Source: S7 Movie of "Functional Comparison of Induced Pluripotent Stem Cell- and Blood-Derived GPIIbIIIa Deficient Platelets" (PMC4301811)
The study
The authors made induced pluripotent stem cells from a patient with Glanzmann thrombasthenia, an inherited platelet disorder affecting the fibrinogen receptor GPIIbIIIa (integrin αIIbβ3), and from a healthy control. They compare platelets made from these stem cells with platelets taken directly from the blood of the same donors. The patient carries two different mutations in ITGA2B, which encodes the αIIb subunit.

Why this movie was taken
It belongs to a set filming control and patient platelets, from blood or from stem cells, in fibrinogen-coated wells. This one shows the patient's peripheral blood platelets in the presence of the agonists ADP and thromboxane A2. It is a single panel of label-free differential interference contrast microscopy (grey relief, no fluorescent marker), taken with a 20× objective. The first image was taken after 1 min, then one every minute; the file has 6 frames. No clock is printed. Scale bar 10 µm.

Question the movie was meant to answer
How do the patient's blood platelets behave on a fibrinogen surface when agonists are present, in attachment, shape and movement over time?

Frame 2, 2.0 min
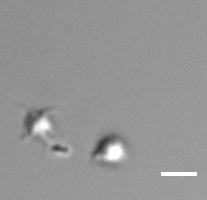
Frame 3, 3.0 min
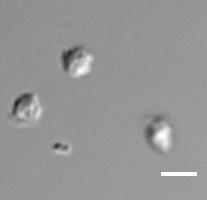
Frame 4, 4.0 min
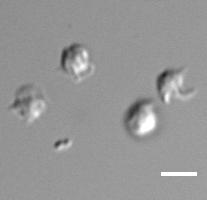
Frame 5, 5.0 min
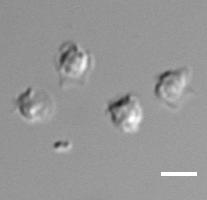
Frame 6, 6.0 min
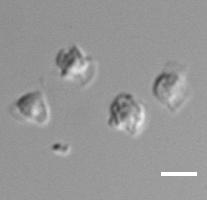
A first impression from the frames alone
Veils appear and vanish within a minute while the thick body stays put. Seen: one looped veil at 4 min, veils on several sides at 5 min including one about 3 µm long below the body, then loss of the lower veil and growth of a curved fan on one side at 6 min. Known: in healthy platelets, engaged αIIbβ3 usually helps stabilise lamellipodia. Inference: actin still pushes membrane out in response to agonists, but too few bonds hold each sheet, so protrusion is separated from stable spreading. Free dorsal or lateral ruffling that never touches fibrinogen is an alternative, and such veils are also common in leukocytes.

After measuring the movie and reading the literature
Patient platelets' thin edge flaps come and go
In one film, three of four patient platelets lacking the main fibrinogen receptor lose part of their thin edge sheets between one-minute pictures and do not flatten fully; this fits the ruffling without stable spreading that the authors already describe.

What cannot be shown comes first. The film has no contact signal, no actin label and one picture a minute, so neither the lifetime of a sheet nor its grip on fibrinogen can be measured, and no stage-matched control exists.

The patient lacks αIIbβ3, the receptor with which platelets hold fibrinogen. The reader saw thin sheets appear and vanish around the upper cell and proposed that membrane is still pushed out but not held.

The sheets are there. The cell is compact at 3 min, looped at 4, has sheets on several sides at 5, and at 6 min has a fan on the right and nothing below. The lower sheet's edge stands at +7 grey levels at 5 min and reads near background at 3 and 6 min. Counting all four cells, three show at least ten retreating edge directions in some interval; the fourth, followed for one interval, mainly advances. Part of the retreat in the left and right cells is shape change, so discrete loss of a sheet is best shown in the upper cell alone.

Several measurements speak against the bold version. The right-hand sheet persists through three frames. The footprint rises by about half. The median edge change overlaps that of the one control cell scored. The scale bar makes control cells over 20 µm wide, about twice the stained cells of Fig 4C, so micrometres are relative.

Elsewhere, the one scorable patient stem-cell platelet shows a loop becoming a folded ridge, while control blood platelets go from round to flat within one or two frames. That difference in flattening is plain; a difference in sheet lifetime is not shown.

The best reading is ruffling after agonists without conversion to stable lamellipodia, secondary to receptor loss (about 65%). The receptor is absent and PAC-1 binding does not respond to agonists. Whether sheets touch and release, never touch, or lack integrin signalling is untested.

The paper already says most of this: loose attachment, subtle membrane movements, never full lamellipodia, with a citation for ruffling in receptor-deficient platelets. Fig 4A stops at 4 min. Normal platelets also attach and detach protrusions early, αIIb-deficient mouse platelets do not spread, and weakly adhering keratocytes have variable edges. What remains is a small detail of timing that six frames cannot settle. Low interest.

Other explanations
1. Free lateral or dorsal ruffles that never touched fibrinogen (about 40%, overlapping the best explanation). For: loop becomes ridge in S5. Against: sheet edges are sharp in the same focus as the small particle, and the footprint grows. DIC cannot decide.
2. Missing αIIbβ3 outside-in signalling rather than too few mechanical bonds: equally consistent, not testable here.
3. Ordinary early-stage activity, not disease-specific (about 25%). For: normal platelets attach and detach protrusions early on fibrinogen; medians overlap the control cell. Against: the S4 control goes from round to spread in one or two frames, the patient cells do not in two to four.
4. Leukocyte (about 12%). For: 9-11 µm by the bar, ruffled look, 100 g spin may leave leukocytes, no marker in the film. Against: control cells at landing have similar size (32-34 px equivalent diameter in both) and flatten like platelets; the bar itself looks too generous. The 99% CD42b+ flow plots do not exclude it, since a platelet scatter gate was used.
5. Focus, drift or compression (under 5%). Particle sharpness varies (maximum gradient 33, 45, 39, 32 in frames 3-6) and it shifts up to 4 px, but neither removes one sheet while enlarging another on the same cell.

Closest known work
Nearest: PMC4301811 (source, opened): the same cells, loose attachment, subtle movements, no full lamellipodia, with ruffling of GPIIbIIIa-deficient platelets cited from ref. 35 (not opened, known only from that sentence). Left as new: only that individual sheets are lost between one-minute frames.
PMC7281675 (opened): normal human platelets on fibrinogen by interference reflection and DIC; attachment and detachment of whole filopodia, partial filopodia-to-lamellipodia transition restored by Mn2+ or thrombin. Differs: no Glanzmann platelets, mostly filopodia.
PMC12805433 (opened, passages): αIIb-deficient mouse platelets fail to spread on fibrinogen; fixed cells.
PMC3086868 (opened, passages): keratocytes at low adhesion are small, round, with variable protrusion and retraction; same principle, different cell.

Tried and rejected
The first polar outline failed on the control cell, whose flat interior lacks contrast; replaced by an outermost-edge detector on a restricted free sector. S4 whole-cell areas are unusable because cells merge and hollow out. Background spectra were not decisive for scale. A claim that control sheets last longer was dropped: only 6-12 measurable directions on one later-stage cell, and medians overlap. 'All round the edge' and 'within a minute' were narrowed to partial sheet loss between frames. All four cells were then counted.

